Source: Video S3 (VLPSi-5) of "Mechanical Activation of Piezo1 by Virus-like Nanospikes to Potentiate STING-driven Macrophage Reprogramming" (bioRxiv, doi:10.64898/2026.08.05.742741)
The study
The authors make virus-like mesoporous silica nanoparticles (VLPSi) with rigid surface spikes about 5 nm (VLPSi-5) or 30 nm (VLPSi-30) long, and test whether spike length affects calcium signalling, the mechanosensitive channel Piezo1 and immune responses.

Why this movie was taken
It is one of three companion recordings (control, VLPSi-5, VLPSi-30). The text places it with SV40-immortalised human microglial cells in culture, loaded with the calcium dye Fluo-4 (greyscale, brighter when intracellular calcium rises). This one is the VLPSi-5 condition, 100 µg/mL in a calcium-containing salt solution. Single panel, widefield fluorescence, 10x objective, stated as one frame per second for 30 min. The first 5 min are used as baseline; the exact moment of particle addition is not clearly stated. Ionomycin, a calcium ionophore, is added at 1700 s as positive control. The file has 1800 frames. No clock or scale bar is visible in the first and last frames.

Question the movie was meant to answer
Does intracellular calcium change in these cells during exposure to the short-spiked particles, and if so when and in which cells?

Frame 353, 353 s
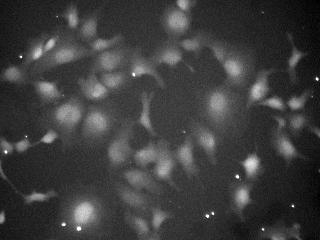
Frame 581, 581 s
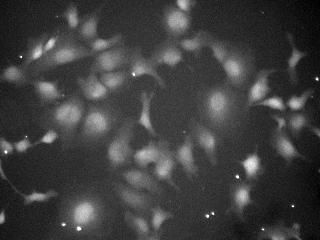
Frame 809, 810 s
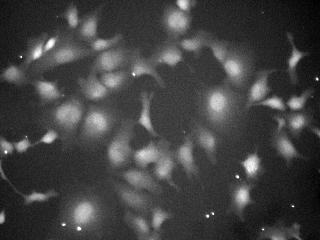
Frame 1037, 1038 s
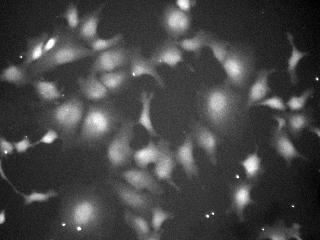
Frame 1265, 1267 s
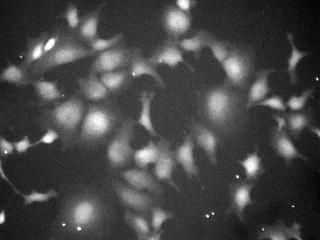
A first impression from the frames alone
Slow, wave-free Fluo-4 rise across the culture during short-spike exposure, larger than in the untreated companion. Seen: after an early sag the typical cell climbs to about 1.7 times its 300 s level, and 42 of 44 cells exceed 20%. The cell-free gap stays constant and no wave passes. The untreated companion rises to about 1.3 times. Abrupt events are about as rare here as in the control (3 of 44 against 2 of 47). Inference: short spikes may shift the set point of calcium entry against pumping rather than trigger discrete signals, which would be a different mode from the long-spike field with its many steep rises. Continued dye activation or light stress could produce part of the drift.

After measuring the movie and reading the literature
Slow calcium-dye rise under short-spiked particles
In the one short-spike recording 47 of 51 cells brighten slowly by more than a fifth, against 25 of 44 in the one untreated recording; the paper already plots this, and both fields had used about the same share of their ionomycin-tested brightening, so the movie cannot tie the excess to the particles.

The cause cannot be tested here: there is one movie per condition, and I found no smooth-silica, calcium-free or dye control. The one normalisation available came out against a VLPSi-5-specific effect. With that said first, the observation itself is sound.

Microglial cells loaded with Fluo-4 brighten slowly in the VLPSi-5 recording. After local background subtraction the median cell reaches 1.65 times its 300 s value by about 1660 s, and 47 of 51 regions exceed 20%. Unclipped cells agree (40 of 41, median 1.67). The field does not move, cell-free ground rises only about 4%, and sharpness changes little. The large cell is a real exception (1.03). Half-rise times in 48 cells show no clustering or direction, so no wave was detected. The 300 s reference is the bottom of an early sag; against the first half-minute the rise is 1.44, and 1.06 in the control.

The control also rises: 25 of 44 cells, median 1.29. Long-spike cells rise about as much (51 of 54) but earlier. The VLPSi-5 excess over control survives matching by brightness. Yet ionomycin also lifts VLPSi-5 cells further. As a share of the gain reached by the end of ionomycin, the slow rise is 0.55 in control and 0.51 in VLPSi-5 (difference interval -0.11 to 0.09), and 0.61 with long spikes. The paper's averaged curves, read by eye, give about 0.42, 0.43 and 0.60. Different dye loading, background or dynamic range could thus make the contrast. Two facts limit this: ionomycin had not plateaued, and VLPSi-5 cells reach half-rise later than control responders (873 against 712 s, p=0.02 uncorrected).

'Abrupt events as rare as in control' holds for large events (4 of 41 against 2 of 38). At a 5% threshold VLPSi-5 has more (14 of 41 against 4 of 38), and noise does not explain it; scaled to each cell's own gain the difference is unclear (15 of 40 against 6 of 21). Neither result establishes a separate mode.

The source paper already reports the finding: more responders, larger amplitude, and mean traces with this sag and climb. Supplementary S2 traces could not be displayed. It credits Piezo1 from knockout data in another microglial type. PIEZO1 expression in this line is known.

My reading: a real signal, already plotted; a particle component is about an even bet. The useful remainder is a caution: normalise to a completed maximal-calcium response, and include smooth silica and calcium-free medium.

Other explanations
1. Dish-to-dish difference in dye loading, constant background or dynamic range scaling a shared drift (about 35% as the whole explanation). For: equal ionomycin-normalised gain; V5 ionomycin/300 s ratio 2.35 vs 1.60; dimmer cells rise more (rho -0.70 in V5, -0.41 in control); the small-event excess shrinks when scaled to own gain. Against: brightness-matched cells still differ (1.85 vs 1.49 at 12-40 grey levels, 1.54 vs 1.24 at 40-60); later half-rise in V5; the paper's batch averages keep the order.
2. Shared drift from light exposure, residual dye de-esterification or medium exchange. For: control also rises, both fields start with the same sag. Explains part; alone it does not explain the larger V5 ratio (about 10% as the whole). Untested.
3. Particle scatter or autofluorescence on cells. Not controlled. Against: cell-free background rises only about 4%; no new puncta obvious in the viewed frames. About 4%.
4. Focus, stage or lamp artefact. Against: shift at most 0.1 px, near-constant background, cells of opposite sign in the same frame. The 7-9% sharpness drop is unexplained but small. Under 3%.
5. Sum of desynchronised small transients. For: 14/41 vs 4/38 cells with 5% peaks. Against: no clear excess after scaling, 27/41 cells have none. It may contribute.

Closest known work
Nearest: the source preprint (opened) - same experiment, same ranking, same slow trace. Left as new: only no-wave and event counts, and the equal ionomycin-normalised gain, which is a caution rather than a discovery. PMC9199162 (opened passages): SV40 microglia express PIEZO1 and PIEZO2; iMGLs and mouse microglia are stimulated mechanically and with Yoda1 on a very similar Fluo-4/TILL set-up, with heterogeneous iMGL responses; no spiky particles. PMC3994969 (opened passages): states that particle-receptor contact in macrophages is accompanied by raised cytosolic calcium; it measures bead uptake, not this trace. PMC10536620 (opened passages): virus-like vs smooth silica on brain endothelium; no matching calcium result in the passages returned. PMC2835761 (opened passages): Fluo-4 can itself induce calcium spikes in neurons; spikes, not a slow ramp. PMC5670529 (search result only, not opened): silica nanoparticles inhibit TRPV4 in airway epithelium.

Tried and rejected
Per-cell scaling of slow rise with ionomycin range (rho 0.86-0.94) rejected: shared denominator; with separate denominators rho about 0.07. Only the field-level comparison is kept. 
My first claim that VLPSi-5 is intermediate in small events is narrowed: true at a fixed 5% threshold (14/41 vs 4/38), not clear after scaling to own gain (15/40 vs 6/21). 
Exact scaled copy of control: not fully supported, V5 half-rise is later. 
Bleaching correction from debris rejected: some dots fade heavily, others do not, and automatic picks mix in cell processes. 
Clipping as the cause: excluding clipped cells leaves 1.67 vs 1.33. 
Control is heterogeneous: left half 1.17, right 1.41; V5 1.69 and 1.58, so control sub-regions still fall below V5. 
The briefing's 'about 450 distinct frames' could not be seen in the kept every-third frames: no identical neighbours in the main movie.

